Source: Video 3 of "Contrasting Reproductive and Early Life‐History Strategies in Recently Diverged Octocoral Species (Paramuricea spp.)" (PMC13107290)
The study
The authors keep colonies of two colour morphs (yellow and purple) of the gorgonian Paramuricea sp. from off Cape St. Vincent, southwestern Portugal, in separate aquaria, collect the eggs, embryos and larvae they release, and compare reproduction, development, larval shape, behaviour and settlement between the morphs.

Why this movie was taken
It is part of the qualitative record of larval behaviour at different ages. It shows the yellow morph at 12 days after spawning; a companion movie shows the same morph at 4 days. Offspring were reared at about 16 °C in seawater. Single panel, dark background; no stain or fluorescent marker is mentioned, so the colours appear to be the larva's own. For the behaviour recordings, yellow larvae were placed in a 10 × 10 × 1 cm box with a black background; whether this close-up was taken in that box or under the stereomicroscope is not stated. No clock or scale bar is visible in the frames seen; frame interval and playback speed are not given.

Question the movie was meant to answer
What does a larva of this morph look like at this age, and how do its body shape, position and direction behave over time?

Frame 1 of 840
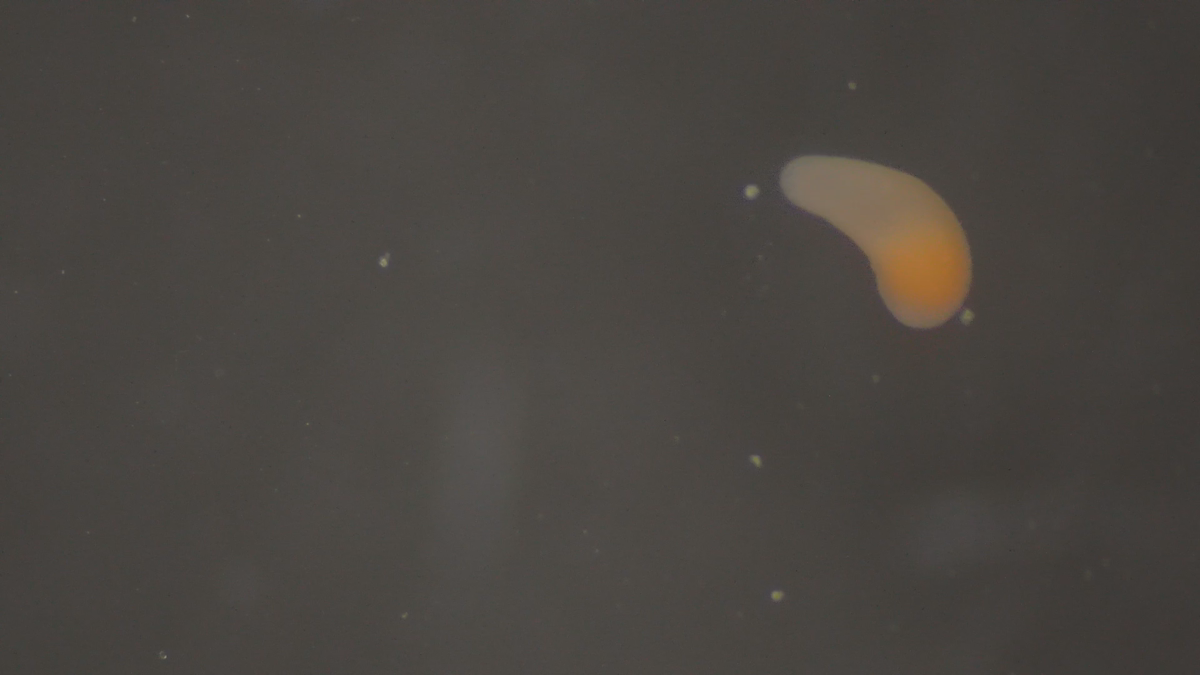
The subject is a planula, the ciliated, mouth-to-be larva of a gorgonian, 12 days after spawning. In other octocorals the planula is a two-layered body: an outer ectoderm whose beating cilia drive swimming and gliding, and an inner endoderm stocked with maternal lipid and yolk, which can feed a larva that does not eat. Contractile cells along the body wall let it bend, shorten and stretch, and sensory cells, often concentrated at the aboral end that normally leads, help it test surfaces before settling and becoming a polyp. The movie will probe how this larva combines ciliary travel with changes of body shape and heading.

At this moment the planula is elongated and strongly curved, with one flank concave and the other convex, which suggests contraction along the inner side of the bend, though one frame cannot distinguish an active bend from a held posture. Its body is already polarised: one end is narrow and pale, the other broader, with dense natural pigment set just behind a paler tip. That pigment probably lies with remaining reserves in the inner tissue, beneath a clearer outer layer. No tentacles or polyp features are visible, so it still has larval form. Which end leads must wait for movement.

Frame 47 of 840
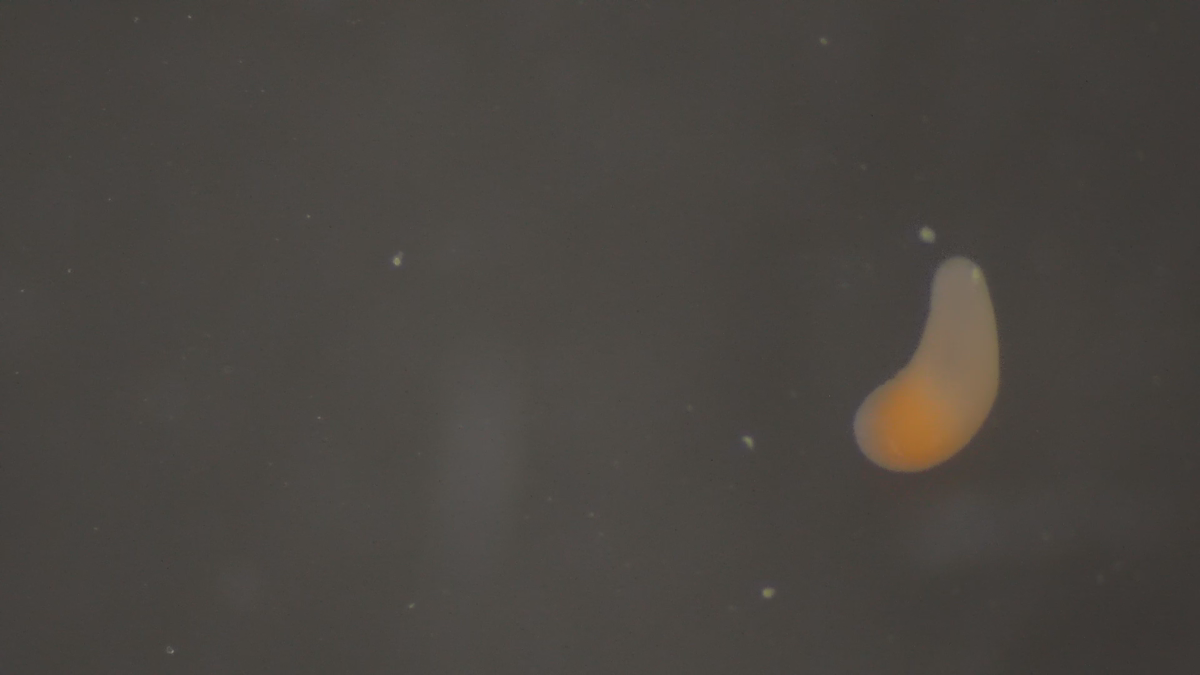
The planula is gliding with its broad, pigmented end first and curving toward its concave flank, so its long axis swings by roughly 70°. Free particles elsewhere barely drift, so the larva is propelling itself. It travels as a fixed comma: its length and width stay almost constant, the depth of its concavity varies by less than a tenth, and no wave of contraction runs along it. Thrust therefore probably comes from ectodermal cilia, too fine to resolve here. Other cnidarian planulae swim by cilia with the aboral end in front (PMC13499137, PMC12225738), which would place the pigment aborally.

The held bend could be a resting shape or steady tension in contractile cells. It may redirect ciliary thrust like a rudder, though uneven beating could also turn the body. The bend stays on one side, with no clear roll.

A particle at the front is nudged outward, slips along the convex flank and is swept backward near the narrow end, as rearward ciliary flow would do. Another keeps pace just behind the pale end, on its inner side, held by mucus or drawn along in the wake.

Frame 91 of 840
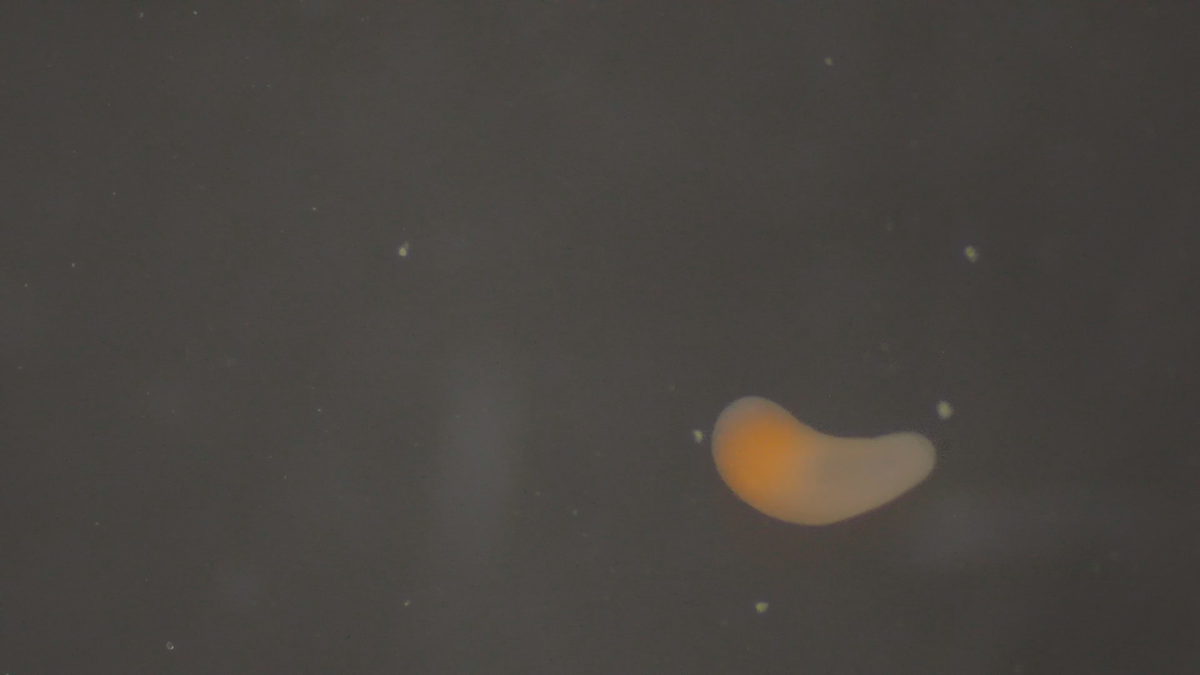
The planula carries on the same turn at about the same pace, its long axis swinging roughly another 70–75°, so it has nearly reversed its heading. It advances about two-thirds of a body length, and its pale end arrives near where the pigmented front had been, so it is gliding around an arc rather than pivoting on the spot.

The body keeps its curvature and length while the whole comma rotates. Steering therefore needs no visible bending stroke: a steady bend, a steady left–right difference in ciliary beat, or both would hold the larva on this arc.

The particle behind the pale end holds a gap of about a fifth of a body length, while the one that slid along the convex flank is left behind and creeps only slowly after the larva. That contrast favours a mucus tether over simple wake. A particle ahead of the front is pushed along, probably by displaced water. The pigment stays in the front part of the body throughout, as expected if it lies within cells.

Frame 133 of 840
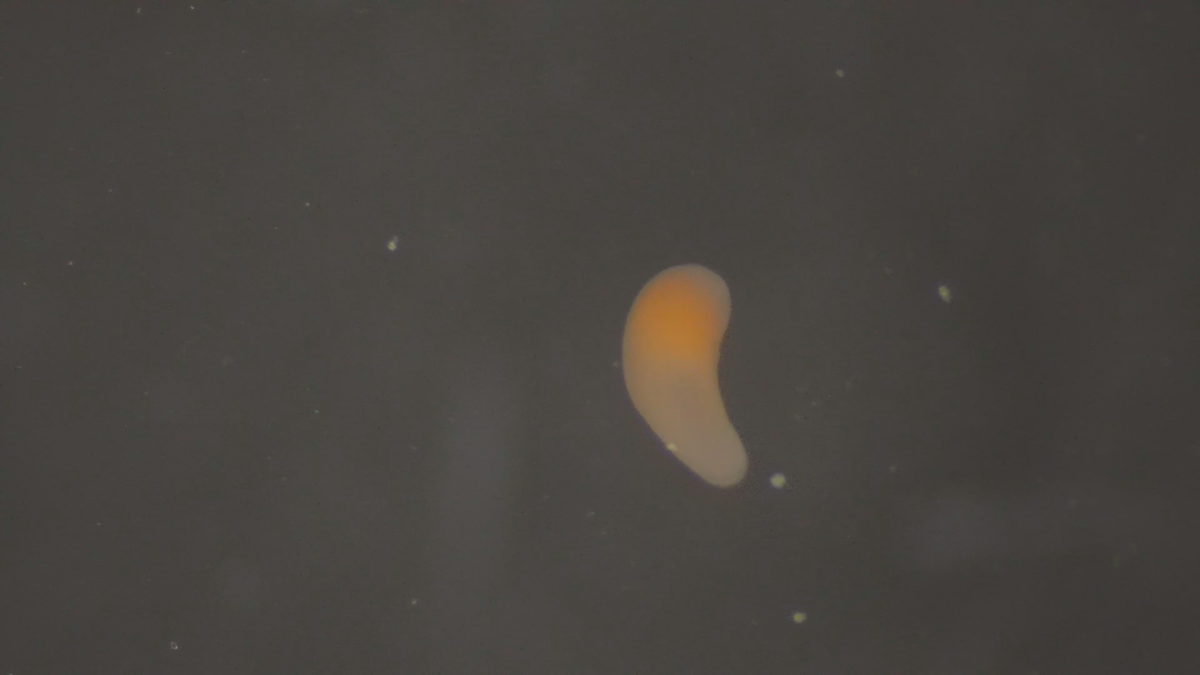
The planula keeps circling: it swings roughly another 70° toward its concave flank at a similar pace, for about 215° since the start, while advancing about 0.7 of a body length. Its shape is held throughout, with the same concavity and no straightening or curling of the pale rear. Such a sustained one-sided turn by a body of fixed curvature, without clear roll, fits steady ciliary thrust converted into an arc, perhaps near a surface, though its depth cannot be seen.

The particle once pushed ahead now slips along the convex flank toward the rear, staying nearly in place as the larva passes, so it is not firmly stuck. The trailing particle again follows the pale end around the curve at the same gap, further supporting a mucus tether. Other nearby particles shift slightly, probably stirred by ciliary currents.

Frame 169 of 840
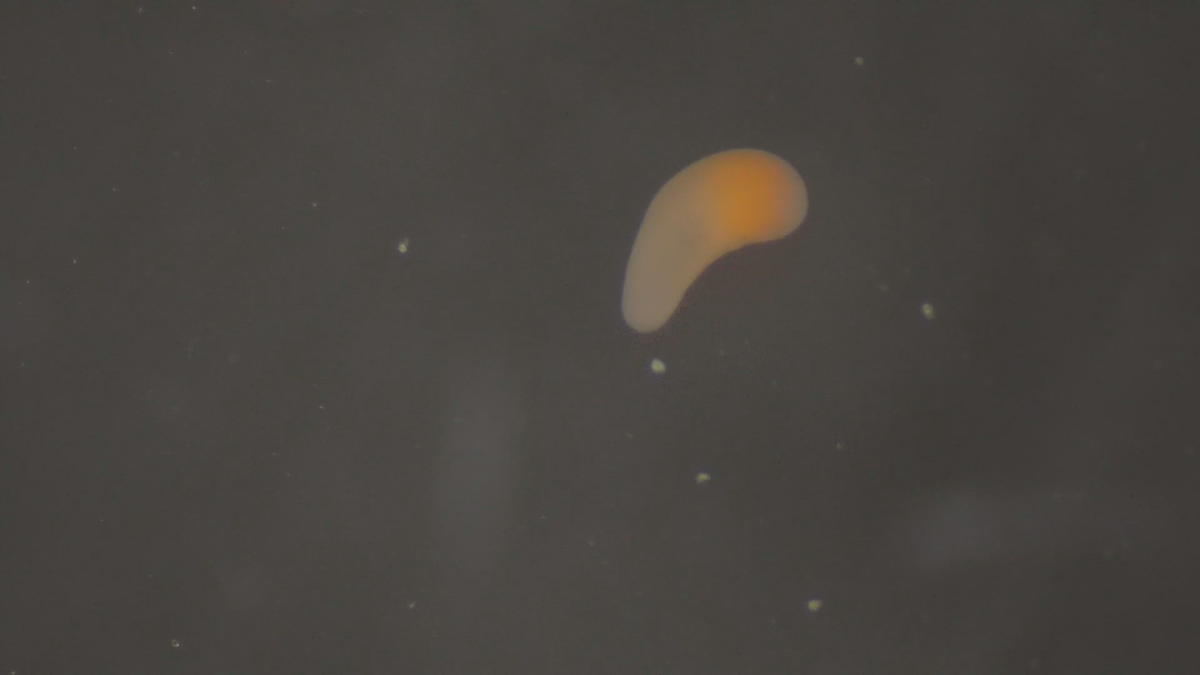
The planula continues the same circling glide, turning roughly another 60° toward its concave flank at a similar pace, for about 275° since the start. Again it advances less than a body length. The comma shape rotates as a unit; the concavity deepens only very slightly and gradually, so there is still no sign of a bending stroke behind the turn.

The particle on the convex flank gives a clear hint about thrust. It slides rearward past the pale tip and moves backward through the water by roughly a quarter of a body length, then slows and creeps forward once the larva has gone. This fits ectodermal cilia pushing water toward the narrow end, with a weak wake behind, and matches the first particle's passage; the cilia remain unresolved. The other particle still follows at a nearly fixed gap, and this contrast between neighbouring particles strengthens the case for a mucus tether.

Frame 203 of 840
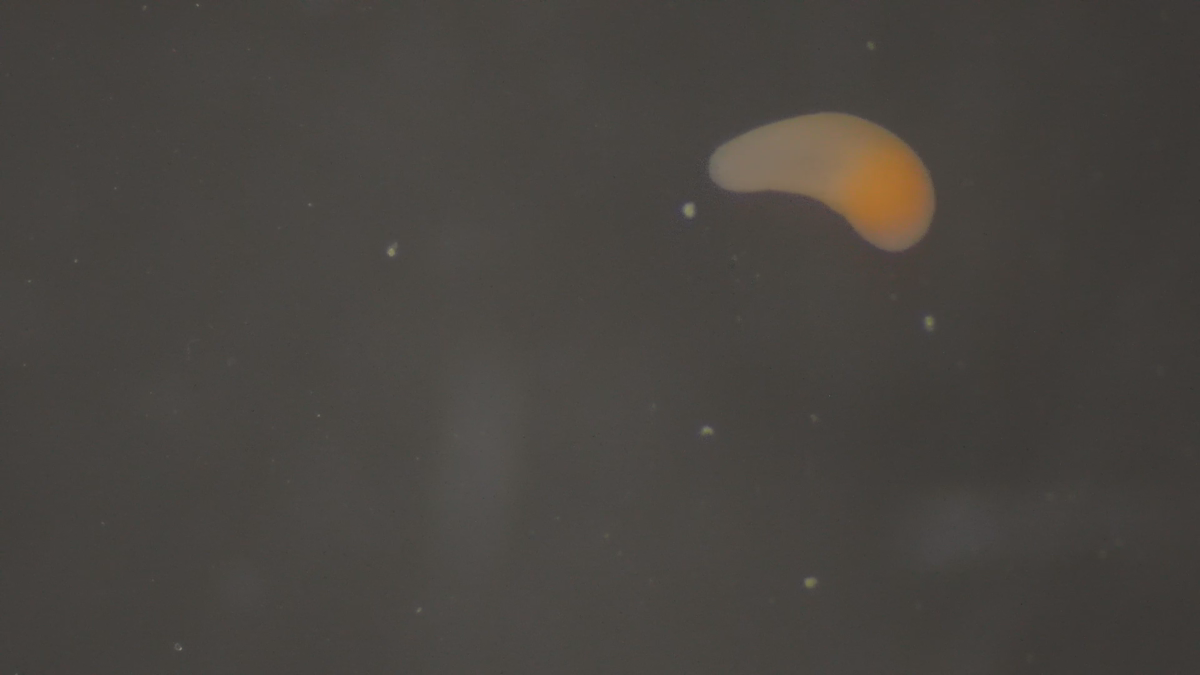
The planula has almost completed a full circle: it swings roughly another 55–60° toward the same flank, for about 335° since the start, and again advances about 0.6 of a body length. The same flank has stayed on the inside throughout, so this larva has a persistent turning bias. Whether it is searching a surface or simply travelling in a curve because its shape or ciliary beat is asymmetric cannot be told from the path alone.

The body holds its comma form. It appears slightly longer and a little more curved than at the start, a drift of a few per cent that is too slow and smooth for a contraction stroke; a small change of tilt would look the same.

The trailing particle keeps its place behind the inner side of the pale end, its gap widening only slightly, while a freer one farther back creeps forward but is outdistanced. That adds support for a mucus tether, with a weak wake drawing water behind the larva.

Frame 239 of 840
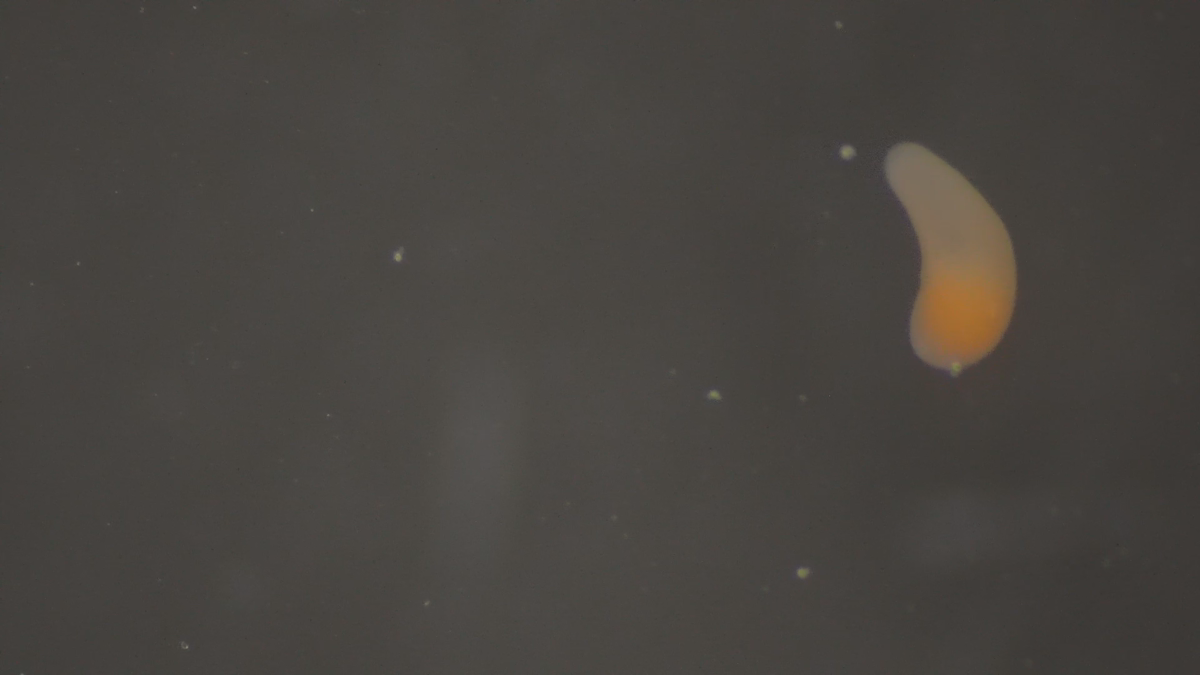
The planula completes its first full circle near frame 219 and keeps turning the same way, swinging roughly another 60° toward its concave flank, or about 395° since the start, while advancing a little over 0.6 of a body length. The bend neither opens nor snaps shut. The body reaches its longest and most curved appearance of this lap, only about 4% longer than at the start, so either it stretches very slowly or its tilt changes slightly around the circle.

A particle ahead is nudged forward, faster as the gap closes, until the clear leading tip reaches or overlaps it. The planula shows no recoil, stop or change of shape. Two particles beside the path drift against its travel, as expected if cilia draw water rearward, though slight background flow could contribute. The trailing particle sweeps around behind the pale end at a nearly fixed gap, still best explained by mucus.

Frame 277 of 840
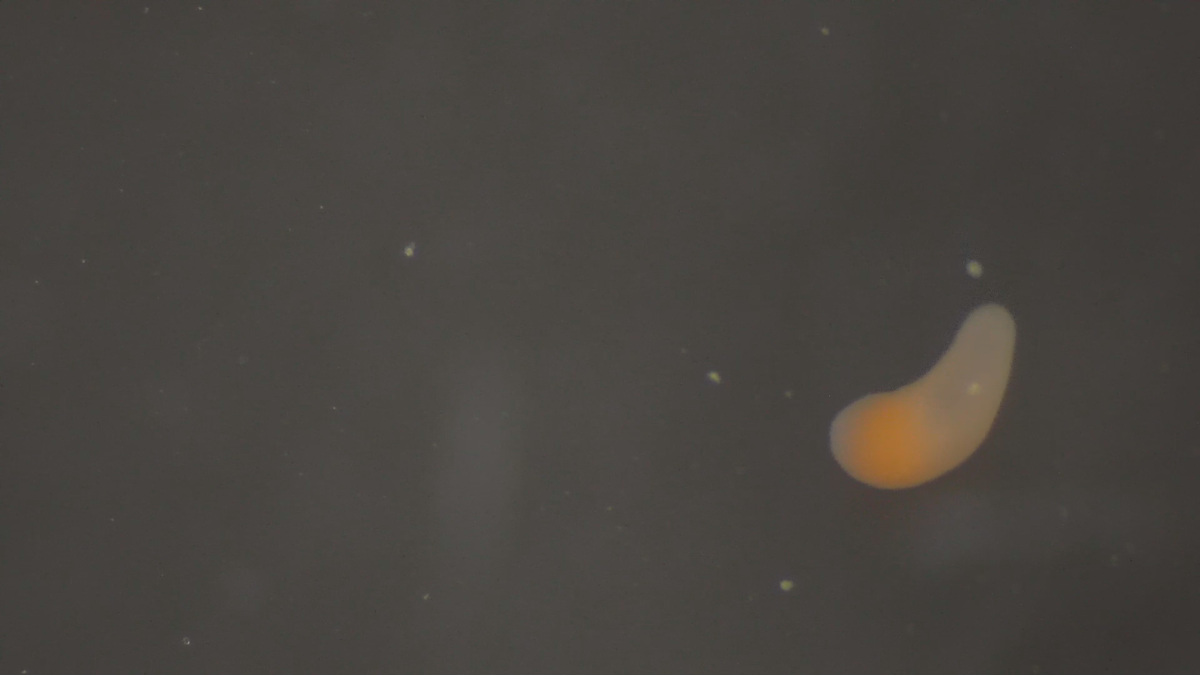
The planula keeps circling, turning roughly another 60° toward the same flank, or about 455° since the start, while advancing about two-thirds of a body length. Over the interval its apparent length and concavity slip back by a few per cent to a tenth, ending close to their values at the start; there is no inward hook of the front.

The particle the tip met was neither captured nor pushed along. The larva slides past it, so the particle crosses from the clear tip over the pigment to the pale mid-body while staying almost in place in the water. It lies well within the larva's outline, so the planula is passing above or below it, and the earlier overlap need not have been head-on contact. The turn does not falter, so no avoidance or feeding response is evident.

The trailing particle, by contrast, follows the pale end at a nearly constant gap, still favouring a mucus tether.

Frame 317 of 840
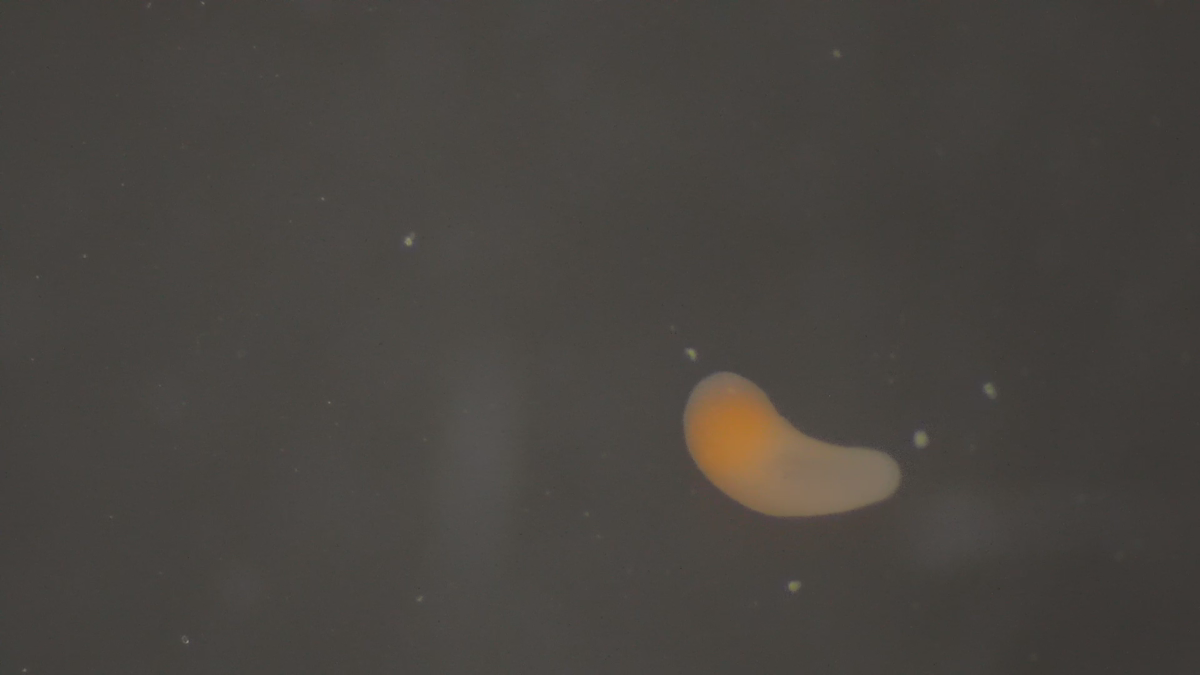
The planula keeps circling, turning roughly another 65° toward its concave flank, or about 520° since the start, while advancing about 0.7 of a body length. Its body keeps the same length and curvature from beginning to end. After nearly one and a half laps this is good evidence that the turn does not depend on repeated shortening of the inner flank; a fixed shape driven by continuous ciliary thrust is enough.

The particle lying across the pale mid-body slips off the narrow end, so it was neither eaten nor stuck. It hardly moves until it nears that end, is pushed a short way backward, then creeps slowly after the larva. This repeats the earlier passages and again fits ciliary flow shed rearward, followed by a weak wake.

The trailing particle passes close beside it yet continues with the larva at a nearly fixed gap. Such a close comparison strengthens the case for a mucus tether, although the two particles may lie at different depths.

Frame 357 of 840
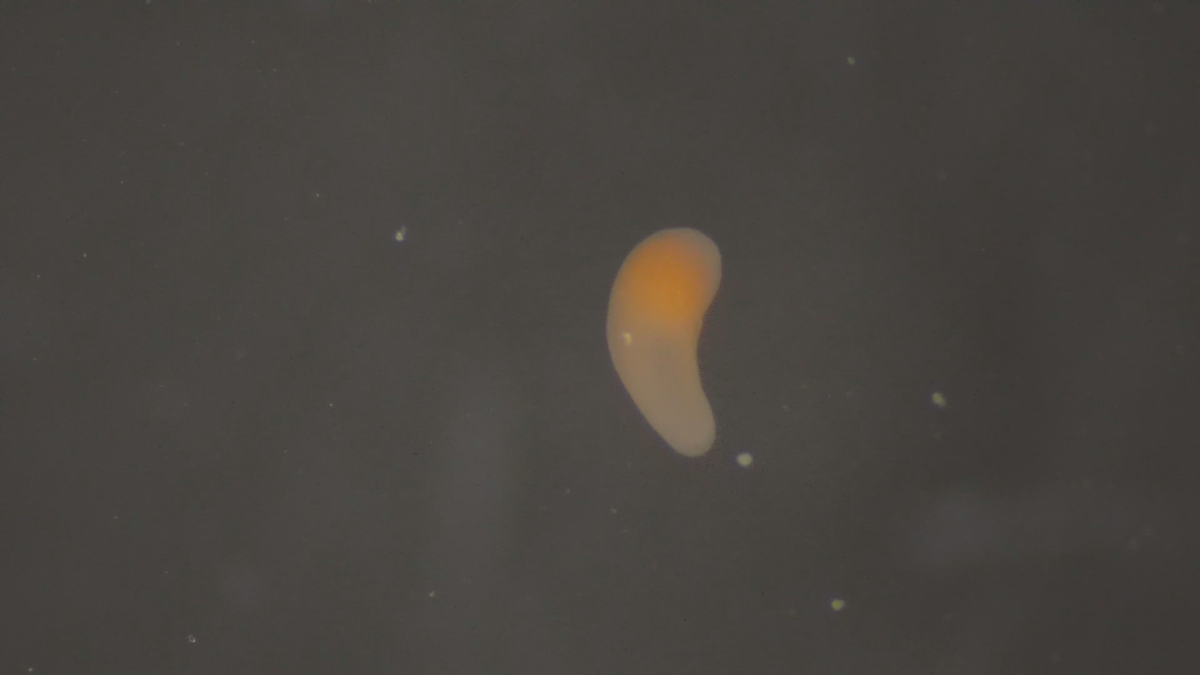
The planula keeps circling, turning roughly another 65° toward its concave flank, or about 585° since the start, while advancing about 0.7 of a body length. The comma is again carried round unchanged, with no opening or hooking of the front.

The particle it now meets is the one that slid along its convex flank on the previous lap, so the larva is sweeping the same small patch of water. The advancing front carries it a short way outward, then it nearly stops over the outer flank and the larva slides past, leaving it beside the pale mid-body. It stays sharp over the dense pigment, so it probably lies on the viewer's side. The planula again neither stops nor turns away, so no avoidance or feeding is evident.

The trailing particle keeps both its gap and its bearing from the pale end as that end swings around, as a mucus tether would predict, whereas the particle left behind earlier falls farther back despite creeping after the larva.

